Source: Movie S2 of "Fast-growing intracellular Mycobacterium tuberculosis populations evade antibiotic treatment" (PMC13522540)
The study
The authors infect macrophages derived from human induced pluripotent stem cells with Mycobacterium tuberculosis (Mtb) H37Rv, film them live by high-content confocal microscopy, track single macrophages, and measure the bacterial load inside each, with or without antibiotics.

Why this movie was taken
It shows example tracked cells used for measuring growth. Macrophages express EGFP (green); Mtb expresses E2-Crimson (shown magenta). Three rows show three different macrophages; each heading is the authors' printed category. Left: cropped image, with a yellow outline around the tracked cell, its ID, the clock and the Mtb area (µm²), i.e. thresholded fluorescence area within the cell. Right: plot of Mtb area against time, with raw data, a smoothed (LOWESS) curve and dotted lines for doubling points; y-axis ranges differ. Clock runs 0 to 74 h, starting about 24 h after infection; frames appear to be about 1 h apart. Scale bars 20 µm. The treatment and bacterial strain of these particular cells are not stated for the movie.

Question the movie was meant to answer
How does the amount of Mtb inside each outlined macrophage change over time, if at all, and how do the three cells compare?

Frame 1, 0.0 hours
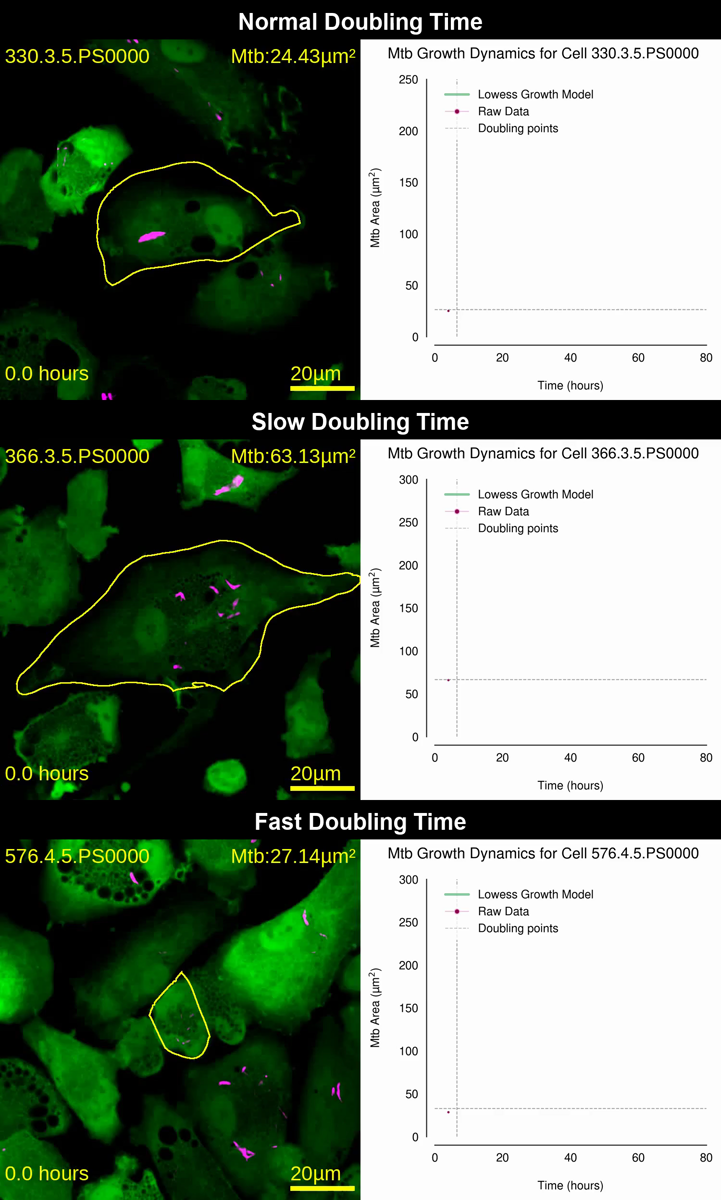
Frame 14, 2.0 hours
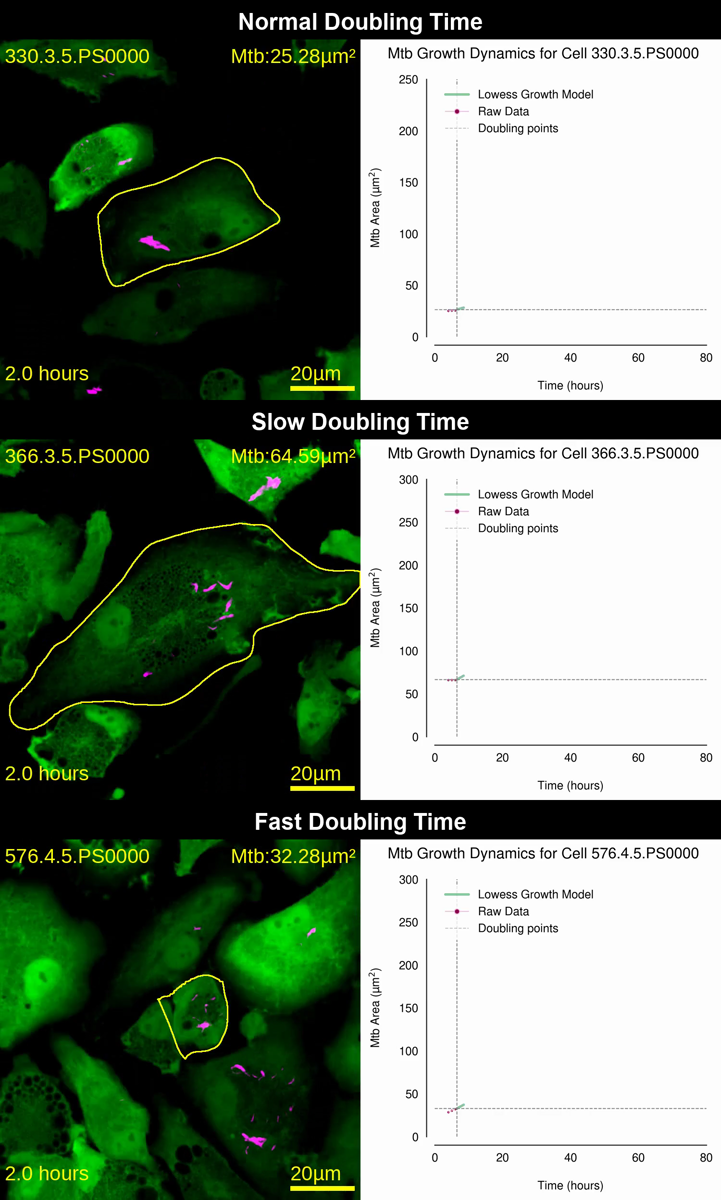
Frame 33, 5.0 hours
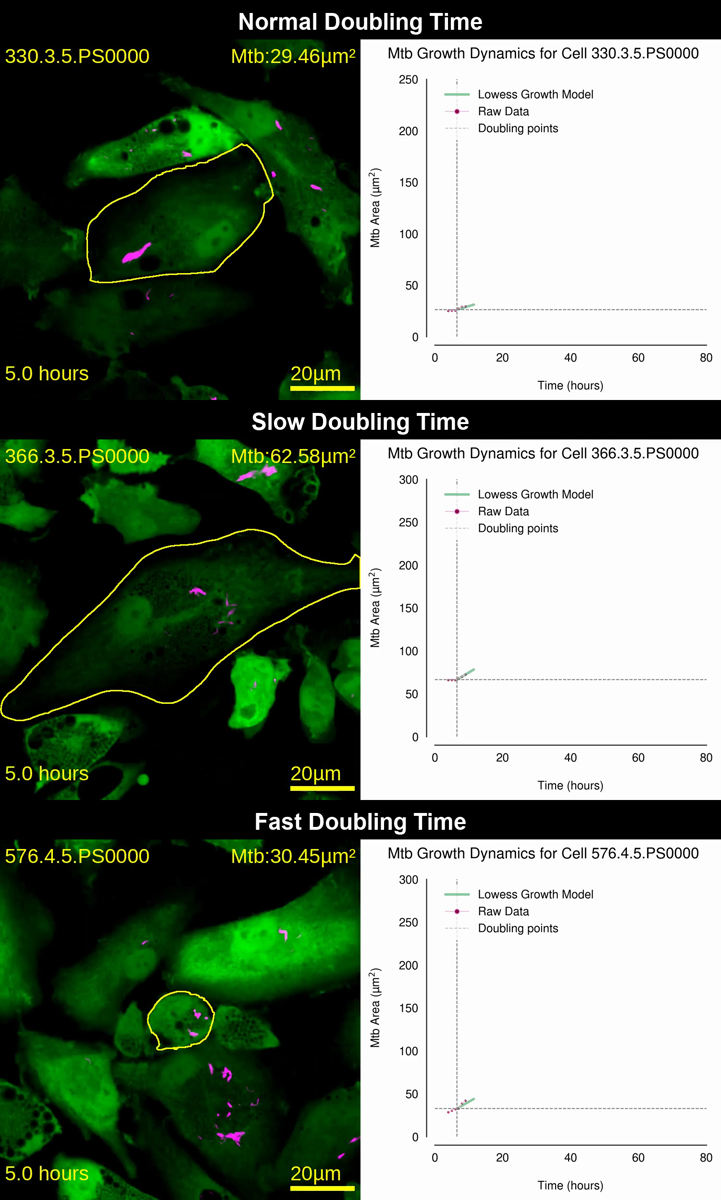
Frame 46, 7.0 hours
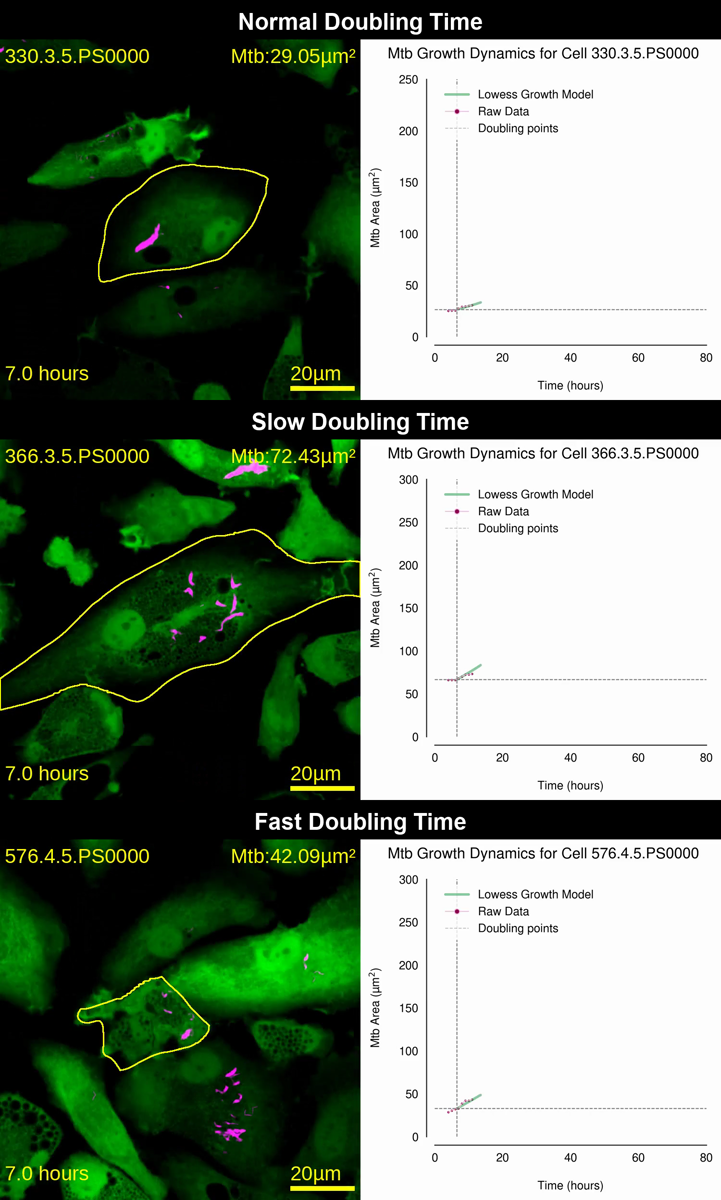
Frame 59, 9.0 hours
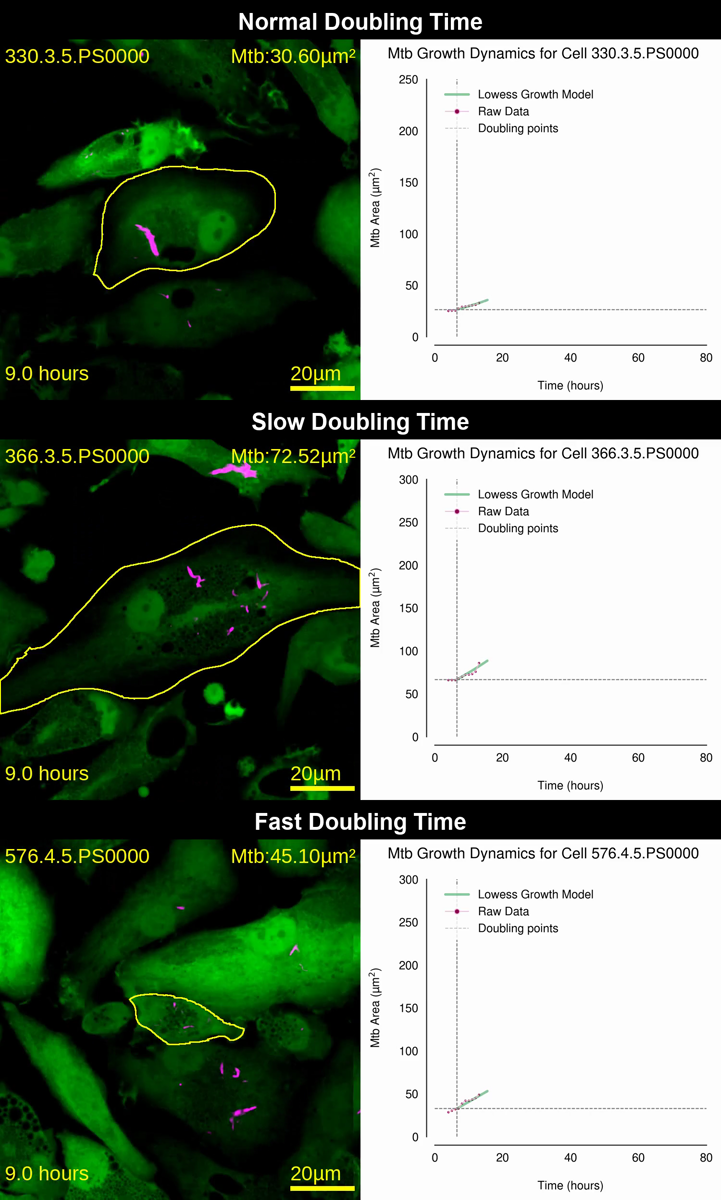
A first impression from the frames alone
Load in the 'slow' host rises closer to a straight line than to an exponential. Seen in the printed values: 63, 94, 113, 161, 194, 220, 254 and 276 µm² at 0, 12, 25, 39, 50, 56, 65 and 74 h, a gain near 3 µm² per hour throughout. The marked doublings lengthen from 26 to 40 h; an exponential would keep 26, a line would give about 52. The first host instead holds 20, 23 and 24 h. Inference: 'slow' may not be one lower division rate. A fixed subset of bacilli may be dividing while others stop, or stacking may hide growth. One doubling time would then describe this cell poorly.

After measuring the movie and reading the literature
TB load growth slows inside one "slow" macrophage
In one macrophage labelled "slow", the measured area of tuberculosis bacteria rose more slowly than a steady doubling but faster than a straight line, and an area-only measure with changing focus leaves it unknown whether bacterial division itself slowed.

The tests that would settle this, integrated intensity or volume from raw stacks and division of individual bacilli, cannot be run on a rendered movie, and my attempt to follow clusters failed. What follows concerns area in one slow host.

I read every hourly printed load and fitted growth models. The curve bends: its specific growth rate falls from about 0.029 to 0.013 per hour, with a bootstrap interval excluding constancy. It is not a line either: hourly gains rise from 2.2 to 4.3 µm², then fall to 3.1. On a scale where 0 is linear and 1 exponential it sits at 0.50 (0.40-0.60), and both extremes fit about equally badly; which is better depends on the window. Against this, the noisier displayed signal leans linear.

Strong departure from exponential appears in 2 of 4 intrinsic hosts, the slow and the "fast" one. The first host (0.85) and the Movie S3 host (0.90) are close to exponential, although curvature is negative in all 4 and distinguishable from zero in 3. It is therefore not a signature of "slow".

The simplest proposed mechanism has the wrong sign, if area tracks bacterial number (inference). A static subset beside a steadily doubling one makes doublings shorten; here they lengthen. Mother-only division predicts a line, which printed areas do not give. Progressive slowing or growing dormancy remains possible. Cluster measurements partly favour the reader: scattered rods seem not to increase while the bundle and a perinuclear cluster do. But that cluster doubles in two hours, which growth cannot do.

Measurement is the main competitor. Load is thresholded area from three slices 2 µm apart, and a mosaic seam with unequal focus crosses this cell. Displayed signal tracks printed area worse here (r=0.85) than in the first host (0.99). Yet dropping poorly focused frames does not remove the bend, and increasing packing was not measured.

The source paper already plots this host with both doublings and says one host can carry several doubling times; some whole-field control curves look near-linear. Only the curve-shape fit is additional. Other single-macrophage studies fit exponentials, and one notes that two bacteria in one host may grow differently.

Verdict: curvature in one cell, overstated as linear; cause untested; low interest.

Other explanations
1. Static non-dividing bacilli beside a steadily doubling subset. Predicts c+A·exp(rt) with c>=0 and doublings that SHORTEN; observed doublings lengthen, free c = -189±47, constrained fit gives c=0. Disfavoured if area tracks number; about 5%.
2. Mother-only division (constant number dividing). Predicts n=0; printed area gives 0.40-0.60, but displayed area is compatible with 0. About 7%.
3. Progressive slowing of all bacilli, or a rising dormant share, as the main cause. Fits the shape; no division marker. About 25%.
4. Clusters at different rates. From 12-70 h the lower-left cluster is slower early (0.015/h) and faster late (0.034/h); the bundle goes 0.029 to 0.020; the scattered remainder does not increase. This partly favours the reader. But the lower-left cluster jumps 25 to 54 µm² between 56 and 58 h while the host goes only 219.5 to 230.8, and rods merge into the bundle. About 8%; cannot tell.
5. Uptake or loss. Steps (+19% at 11 h; +12% at 43 h then -10%) look like focus or segmentation noise; not excluded.
6. Bleaching or reporter dimming: not testable from rendered colours.

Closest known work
Nearest: PMC13522540 (source, opened): same host plotted with lengthening doublings, and several doubling times per host stated. Left as new: only the curve-shape fit (n about 0.5 in one host).
PMC9600446 (opened at passages): same area-above-threshold measure, exponential fitted; bacteria within a host are more alike than between hosts, yet two may differ. Mouse cells; no deceleration test in the passages read.
PMC7735758 (opened at passages): integrated intensity per cell reported exponential in macrophages, plus a non-growing fraction assigned per infected cell.
PMC5319838 (opened at passages): exponential fits in single live and dead macrophages; rate change tied to host death.
PMC5042079, PMC9755487 (search abstracts only): replication reporters for non-replicating subpopulations; a suitable tool, not applied here.

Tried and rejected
First segmentation crashed on the third host and was redone. Displayed colour does not reproduce the authors' threshold, so printed values are primary. Displayed intensity as a proxy for mass: too noisy in the slow host (r=0.81 with printed; best n=-0.7, linear and exponential only about 10% apart), although the same measure recovers near-exponential growth in the first host (n=0.80). Per-cluster rates rejected for jumps and merging. Two 0.00 readouts in the third host (3, 10 h) dropped as missing segmentation; the first 3 h of the S3 host dropped because its readout rises 1.6 to 7.6 µm². Resampling from the intermediate curve, linear beat exponential in 62% of draws.

